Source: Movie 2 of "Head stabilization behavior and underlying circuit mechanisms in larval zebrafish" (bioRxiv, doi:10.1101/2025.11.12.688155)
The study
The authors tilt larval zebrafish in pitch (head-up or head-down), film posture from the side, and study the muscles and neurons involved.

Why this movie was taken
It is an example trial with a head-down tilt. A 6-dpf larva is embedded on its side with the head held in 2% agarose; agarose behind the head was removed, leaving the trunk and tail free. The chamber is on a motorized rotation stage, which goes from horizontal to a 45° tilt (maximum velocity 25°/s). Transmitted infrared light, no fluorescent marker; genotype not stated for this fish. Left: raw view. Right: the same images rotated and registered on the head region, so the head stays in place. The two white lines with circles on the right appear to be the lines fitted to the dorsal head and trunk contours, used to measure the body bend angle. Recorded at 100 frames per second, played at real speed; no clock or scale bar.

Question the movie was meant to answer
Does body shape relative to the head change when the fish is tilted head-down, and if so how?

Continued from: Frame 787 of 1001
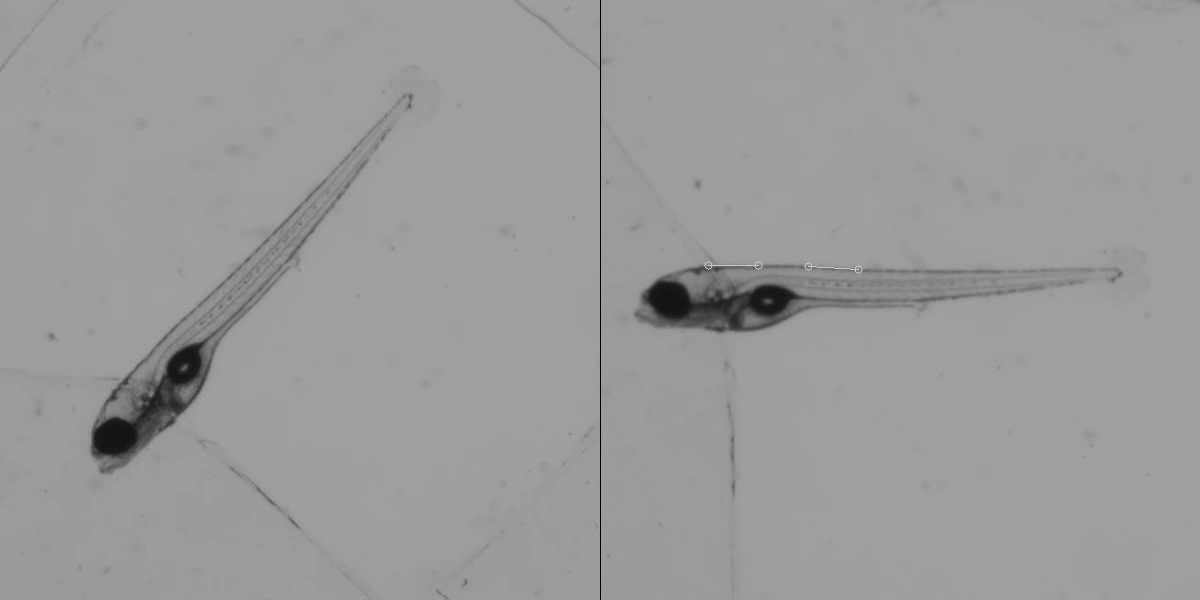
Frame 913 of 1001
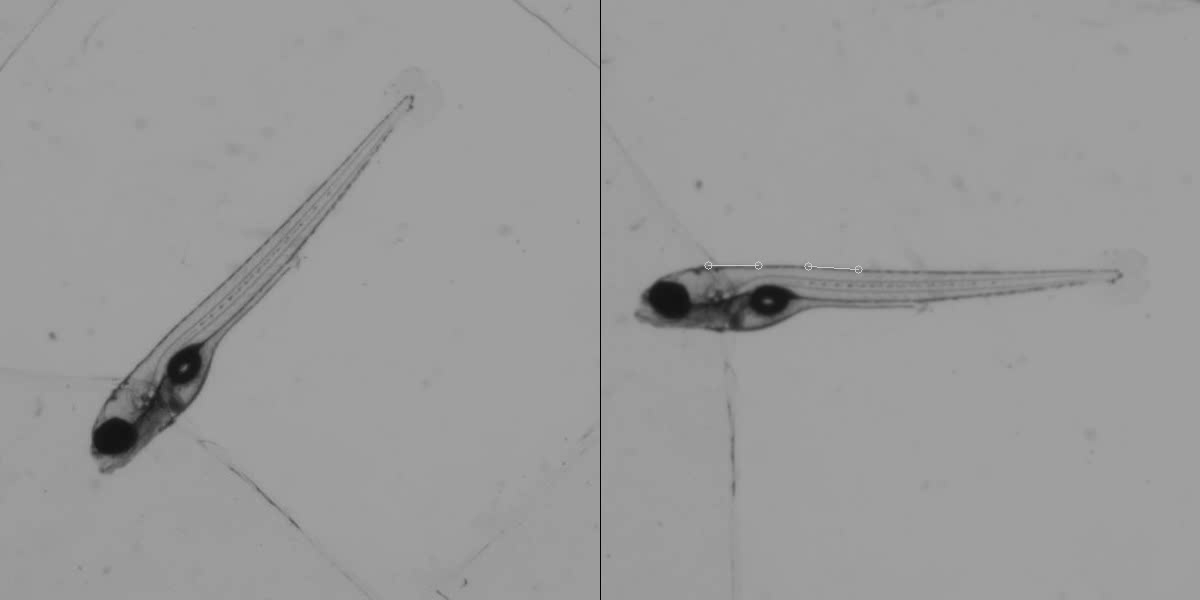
The larva keeps most of its dorsal bend while relaxing it only slightly further, about 3.3 s after rotation stopped. With the head still at 45° nose-down, the trunk and tail turn ventrally by only about 0.2° over 1.26 s. That is far slower than the 1.4° lost over the preceding interval of equal length, and roughly three quarters of the peak lift remains. The fitted trunk line does not change beyond its jitter, and there is no beating or swim bout.

The slowing return suggests that muscle drive is settling toward a sustained level rather than collapsing. Continuing otolith displacement could maintain that level through slow muscle, while partial adaptation in afferents or central neurons could explain the fading part. Stirred water is now a weaker explanation this long after the stop. However, the near-level stretch is too short to tell a true plateau from very slow decay, and muscle activity itself is unseen.

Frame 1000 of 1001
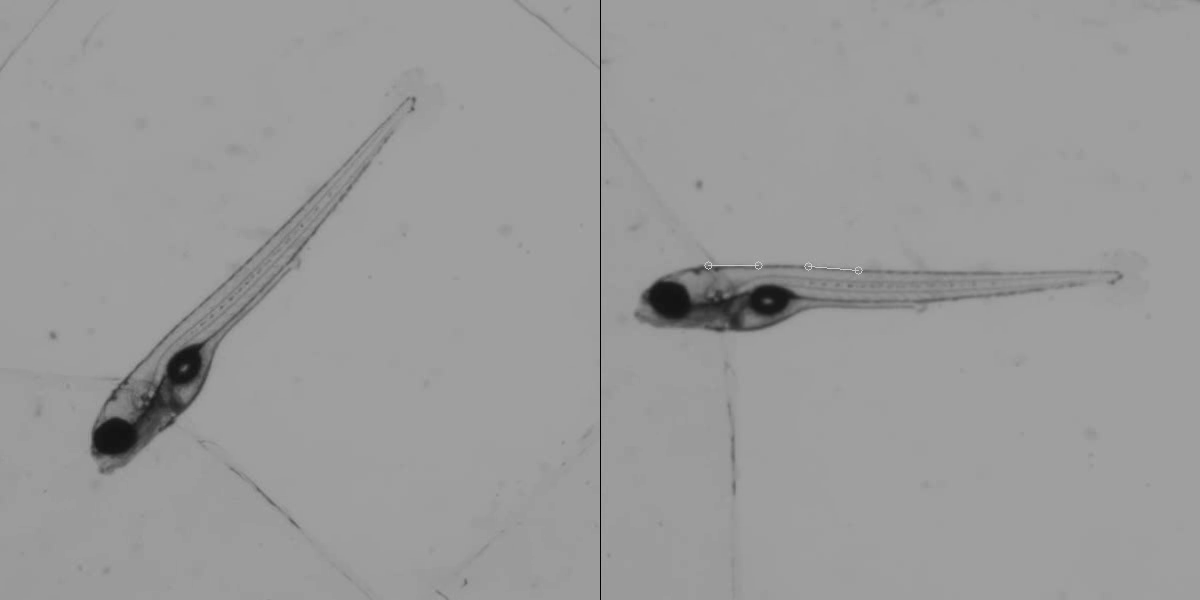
The larva ends the trial still holding most of its dorsal bend, about 4.2 s after rotation stopped and with the head still at 45° nose-down. Over this last 0.87 s the trunk and tail turn ventrally by nearly another 0.4°, to about 4.9°, or 70% of the peak, and the fitted trunk line steepens slightly. No swim bout interrupts the hold. The step is small but well above the resting jitter, and it is faster than the loss over the previous interval, so the bend has not reached a true plateau and muscle drive is probably still declining slowly.

In this trial, then, body shape does change: the anterior trunk bends dorsally by about 7° as the tilt grows, then partly relaxes. The lasting part probably reflects continued utricular drive to slow trunk muscle, and the fading part adaptation or a rotation-related component. In a free larva the bend could help bring the nose up. Showing that it is vestibular and muscular would require otolith-deficient fish, muscle or neuron recordings, and repeated trials.

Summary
The larva is a gravity-sensing posture system. In other work, tilt shifts the utricular otoliths, and hair cells and brainstem pathways drive spinal motor neurons to unequal muscle tone. Here only body shape is visible.

The larva stays still and nearly straight until the tilt starts at about 3.2 s. The body moves as one unit until about 3.8 s, when the head is about 5° nose-down. The trunk then bends dorsally at the level of the swim bladder and carries a straight tail with it. The bend grows steadily, reaching about 1.2° at 12° of tilt, 3.6° at 26° and a peak of about 7° at about 5.9 s as rotation stops at 45°. It stays near that peak to about 6.6 s, then relaxes to about 5.5° by 7.9 s and 4.9°, or 70% of the peak, at 10 s. No swim bout occurs.

The slow growth and long hold suggest graded slow-muscle drive. In a free larva, such a bend could help raise the nose.

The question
Yes: in this trial, body shape relative to the head changes, and the trunk bends dorsally. The movie answers that clearly for one fish, but answers only partly why it happens.

Frames 1 and 379 show nearly the same baseline shape. Frame 469 shows the tail raised relative to the head, frame 661 shows the bend close to its peak, and frame 1000 shows a smaller bend that persists. The fitted trunk line flattens by more than 5° between frames 1 and 661 and steepens partly by frame 1000. The head stays fixed with the agarose.

The dorsal direction, size and later relaxation favour muscle over passive unloading. The paper's companion head-up trial strengthens this: the trunk there bends ventrally by nearly 10°, whereas loss of sideways gravity load would lift a sagging tail dorsally in either direction of tilt. Neither vestibular origin nor muscle activity is shown here.

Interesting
1. The bend fades partly while head angle stays constant, and it is still falling slowly at the end. The larval roll reflex also declines during a held tilt (PMC10006170), and the calcium response of utricular ganglion neurons decays to about half (PMC9772181), so sensory adaptation is a good candidate. A rotation-related component or falling muscle force could also contribute. The companion head-up bend loses only about a tenth over the same time, so fading may differ with direction or between trials. I am confident of the fading, not its cause. Longer holds, several tilt speeds, and calcium imaging of vestibular, reticulospinal and motor neurons could separate these.

2. The bend concentrates near the swim bladder, while the tail stays straight. In the companion movie, activating the area of the midbrain nMLF bends the trunk ventrally near the same place, so this dorsal bend probably needs another route or less nMLF drive. Vestibulospinal neurons, which receive mostly nose-down-tuned input (PMC9420129), are a candidate. The anterior trunk, next to the agarose edge, may also simply bend more easily. I am confident of the location. Moving the agarose edge, imaging muscle calcium along the body and ablating each pathway would test this.

3. The bend starts about half a second after the tilt, when the head is only about 5° down. This could be a threshold or a delay in neural processing and slow-muscle force. Confidence is low because one ramp cannot separate angle from time. Small tilts held for seconds, and fast versus slow ramps, would distinguish them.

